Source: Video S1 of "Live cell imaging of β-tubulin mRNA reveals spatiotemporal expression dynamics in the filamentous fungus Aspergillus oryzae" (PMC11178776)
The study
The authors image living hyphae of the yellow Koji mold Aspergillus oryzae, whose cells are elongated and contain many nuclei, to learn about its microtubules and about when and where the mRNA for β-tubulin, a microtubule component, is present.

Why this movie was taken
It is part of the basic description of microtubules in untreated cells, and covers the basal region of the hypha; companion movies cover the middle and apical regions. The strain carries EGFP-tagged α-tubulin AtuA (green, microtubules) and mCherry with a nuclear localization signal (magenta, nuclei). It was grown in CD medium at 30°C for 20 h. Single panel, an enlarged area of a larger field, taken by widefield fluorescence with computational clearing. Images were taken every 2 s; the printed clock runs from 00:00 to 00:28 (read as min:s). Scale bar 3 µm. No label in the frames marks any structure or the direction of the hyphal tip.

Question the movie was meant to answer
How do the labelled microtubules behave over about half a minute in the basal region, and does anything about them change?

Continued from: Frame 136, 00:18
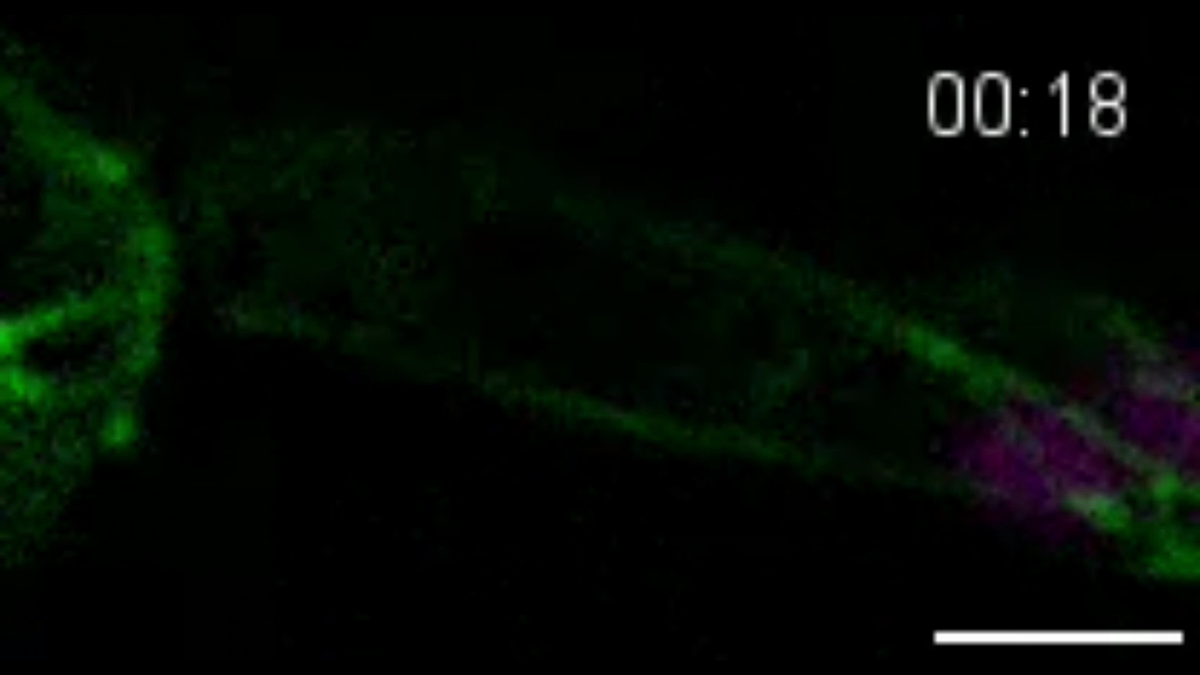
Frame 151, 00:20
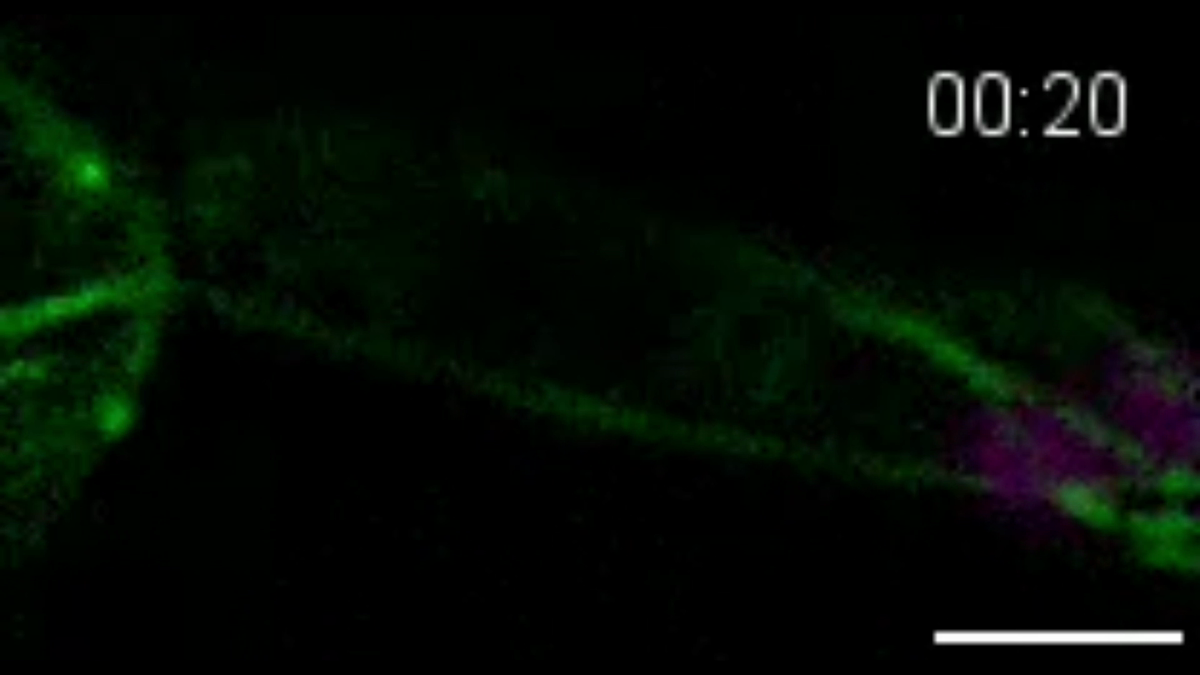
The lower filament has reached the probable septum. Its faint end gained another 0.3 to 0.4 µm and now stops within about a quarter of a micrometre of the neighbouring compartment's tubulin, almost opposite the point where the thick filament sharpens into the rim. Since 00:06 the filament has added about 3.2 µm at roughly 0.23 µm/s, somewhat faster than EB1-marked plus ends in *A. nidulans* (about 0.12 µm/s, PMC3967960) but of the same order. Growth from the nuclear side toward the septum explains this best, so its plus end probably faces the septum.

The septal pore has been named as an organizing centre in *A. nidulans* (PMC10823093), so the thick filament on the other side could be rooted there, but a filament that has grown to this point is not evidence of nucleation at it. Passage through the pore, or chance alignment, remains possible.

The rim has thinned as both spots become compact again; the newer one lies about a quarter micrometre farther inward, consistent with microtubule ends moving along the cortex. Tubulin no longer encloses the dark oval, weakening the vacuole reading. Only a faint patch marks the short polymer's outer end. The upper filament is brighter near the nuclei, where it has bent slightly. The bright strand at the nucleus has slipped farther toward the septum.

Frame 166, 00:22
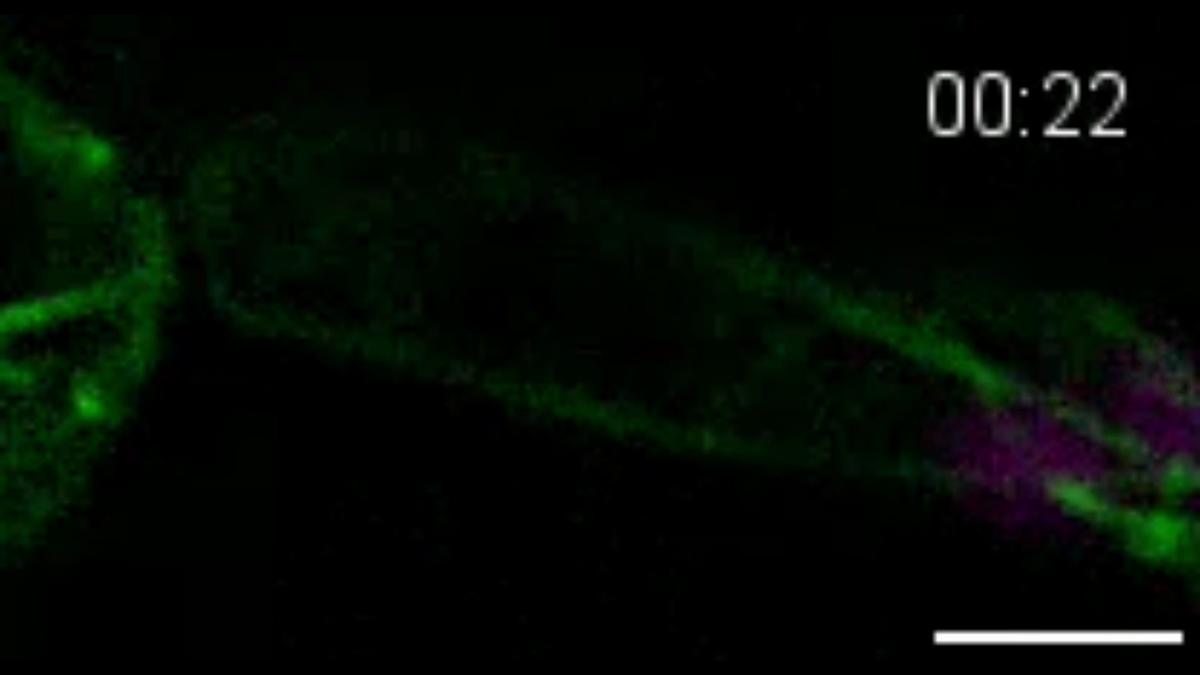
The lower filament has stopped advancing at the septal side of its compartment, and its end now turns sharply along the end wall. About half a micrometre of bent line has appeared beyond the corner where there was almost no tubulin before, continuous with the shaft, although farther along it merges with haze that was already there. A plus end that keeps growing against the septal wall would be deflected this way, and plus ends in *A. nidulans* have been followed around the hyphal tip in the same manner (PMC3967960). A dark gap separates the two compartments' tubulin, so passage through the pore looks less likely.

Across the gap, the thick filament still meets the rim but is dimmer there. The older spot has moved about 0.35 µm inward, leaving the rim intact beside it, which weakens my 00:18 idea that it ends a microtubule continuous with the rim. The newer spot has shifted slightly outward, still capping its streak.

The upper filament has straightened again, so its bend was elastic. The short polymer shows only as a faint stub beside it. At the nucleus, the bright strand's end lies about 0.8 µm nearer the septum than at 00:08, while the mCherry has shifted far less, so this bundle is sliding or extending along the nucleus.

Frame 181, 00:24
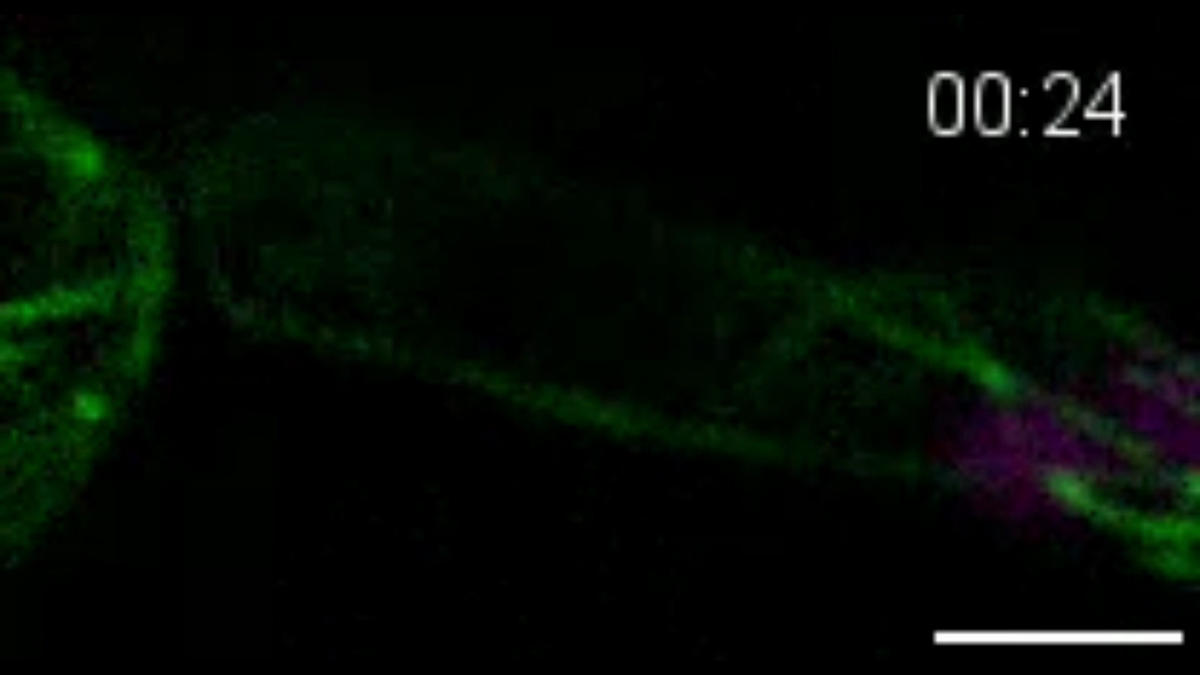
The upper filament and the bundle at the nuclei change most, mainly by bending and separating rather than by losing polymer. The upper filament now has a slight outward kink while staying continuous to the nuclei. A faint line leaves it at the kink, heading toward the lower filament. If this is the short polymer, the point where it parts from the upper filament has moved most of a micrometre away from the nuclei since 00:16, as expected if the two are zipping together and the free end pulls or pushes at the junction. Its recurrence favours a persistent microtubule that bends and bundles over cycles of catastrophe and regrowth, but the signal is too weak to be sure.

At the nuclear edge, the compact tubulin focus opens into a curved filament with a second strand beside it, as at 00:16. Microtubules that separate and regroup like this suit a loose bundle or crossing better than a single spindle pole body.

The lower filament holds its reach, so its bent end near the septum is not transient. Across the gap, the thick filament dims just short of the persistent rim, again within its usual fluctuation. The older spot stays put, detached from the rim.

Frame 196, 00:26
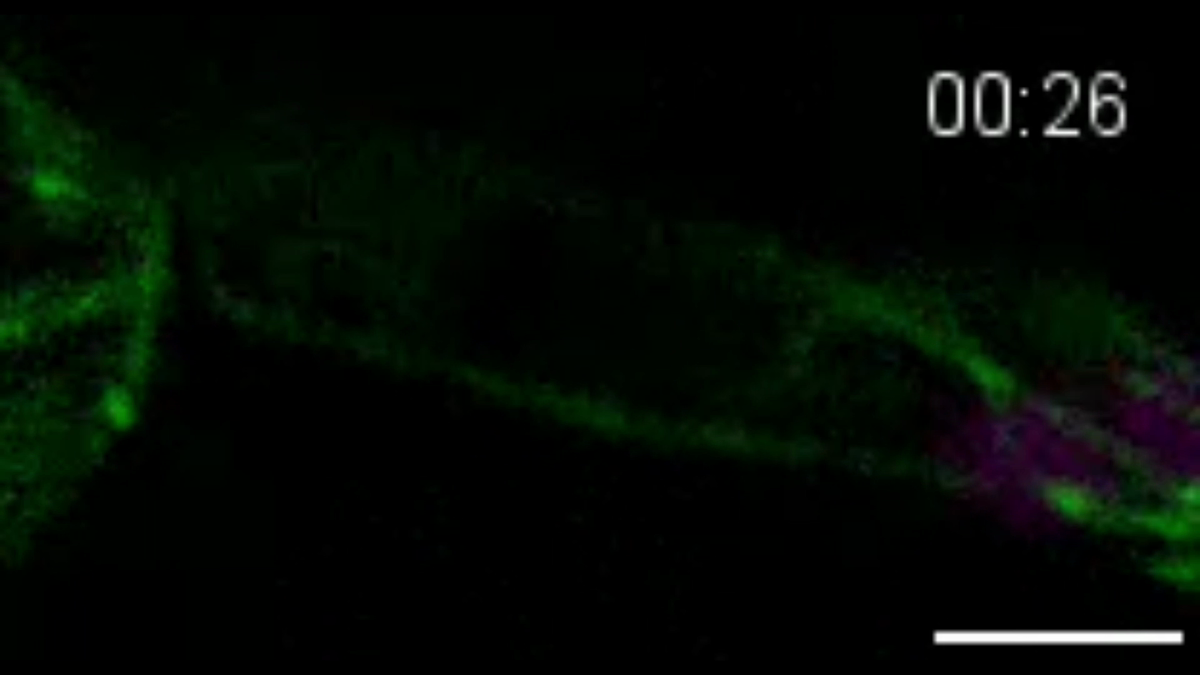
Tubulin-rich structures at the neighbouring compartment's edge move again, and the two spots shift independently. The older spot returns about 0.35 µm outward and now sits at the end of the rim, which has become thinner and reaches it more continuously. This repeated detaching and rejoining suits a tethered microtubule end that swings at the cortex, so my 00:22 doubt about the spot ending a rim microtubule was probably too strong; chance overlap remains possible. The newer spot moves about half a micrometre inward and no longer clearly caps its side streak, which argues against a fixed organizing site. The thick filament blurs and broadens, probably through defocus or a splaying bundle.

On the nuclear side, the upper filament bows farther outward near the nuclei, by about 0.2 µm, and the faint short polymer still curves away from it. The lower filament, including its bent end, barely changes, so this interval shows mostly bending and repositioning, without clear net growth or loss.

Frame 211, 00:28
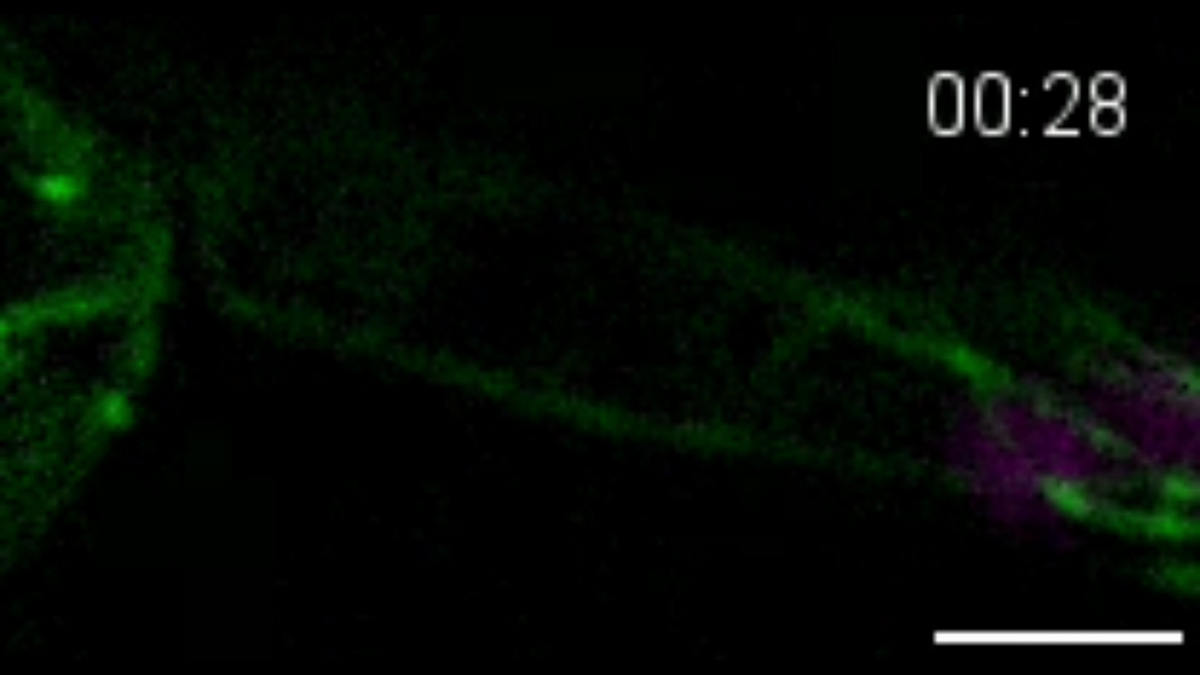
The thick filament sharpens and curves into the rim near the middle of the probable septum, while the lower filament's corner lies almost directly opposite, about 0.7 µm away across the dark gap. This geometry has barely changed since the lower filament's end turned along the wall, so it shows a stable arrest near the septum rather than a renewed alignment. An organizing site at the pore could root the thick filament, but no continuous polymer crosses the gap. The filament's recovery favours defocus over splaying at 00:26. Both edge spots nearly hold position.

On the nuclear side, the upper filament relaxes inward by about 0.2 µm, and the bright strand at the nucleus remains a curved line with a neighbour, while nuclear mCherry stays in place. The short polymer shows only as a faint stub.

Over 28 s, this basal array therefore persists while its members bend, slide and regroup, probably under motor or cytoplasmic forces. One end does more: the lower filament grew about 3 µm to the septum at a fairly even pace and then stopped and bent there. No member shows an unambiguous catastrophe, partly because filaments drift through focus.

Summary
Microtubules run along this basal stretch between nuclei and a probable septum, and are likely tracks for motor-driven transport. The array persisted for 28 s while its members changed. The main net event was growth of the lower filament. After little change until 00:06, its end advanced about 3.2 µm by 00:20, near 0.23 µm/s, reached the septum, then stopped and bent along the end wall. The upper filament bent and relaxed by only 0.1 to 0.2 µm (clearest at 00:02–00:04 and 00:24–00:28), as an elastic polymer would under motor or cytoplasmic forces. A short polymer between the long ones switched between a straight course (00:00, 00:04–00:08) and an arch (00:02, 00:10–00:16). From 00:18 only its outer end stayed visible, so it probably bowed and then bundled along the upper filament; defocus is not excluded.

Across the gap, a tubulin-rich rim appeared along the septal face at 00:14–00:18 and stayed; a thick filament repeatedly met it, and two tubulin spots moved independently near the edge. Nuclear mCherry shifted little, while a bright strand slid or extended about 0.8 µm along the nucleus toward the septum.

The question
Yes, within half a minute the labelled microtubules change, but the basal array is not dismantled. Net elongation is well supported in the lower filament: its end is progressively nearer the septum at 00:08, 00:10, 00:14, 00:16, 00:18 and 00:20, then holds to 00:28. Bending and repositioning are clear in the short polymer (00:02–00:10), the upper filament (00:24–00:28) and the spots across the gap (00:14, 00:22, 00:26). Shrinkage is not established: the short polymer's losses at 00:04 and 00:18 fit straightening and bundling or defocus at least as well as catastrophe. Sampling one plane leaves individual ends ambiguous over a single 2 s step. In the apical companion movie, a growing end advances at a similar order, about 0.15 µm/s, so this basal end is not visibly slower; one filament from each region does not make a comparison.

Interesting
1. The lower filament grows to the septum, stops and bends (00:06–00:28). Its plus end probably faces the septum, and the wall or cortex may deflect it. Confidence is fairly high for growth and arrest, low for cause. Fast 3D imaging with a labelled plus-end protein such as EB1 would show polarity and whether the end pauses, grows along the wall or shrinks later.

2. The rim lights up beside the older spot first and then extends past the thick filament's contact point (00:14–00:18). Microtubules may be extending along the septal face; an organizing centre at the pore, as named in *A. nidulans* (PMC10823093), is another possibility. Confidence is low to moderate. Co-imaging γ-tubulin and a septal-pore marker, then following regrowth after cold or drug depolymerization, would test it.

3. The short polymer's straight and arched courses never appear together, and its junction with the upper filament moves away from the nuclei between 00:16 and 00:24. This suggests sideways bowing followed by zippering. Confidence is moderate for bowing, low for zippering. Volumetric tracking, with and without dynein or kinesin function, would separate motor-driven bundling from tilting.

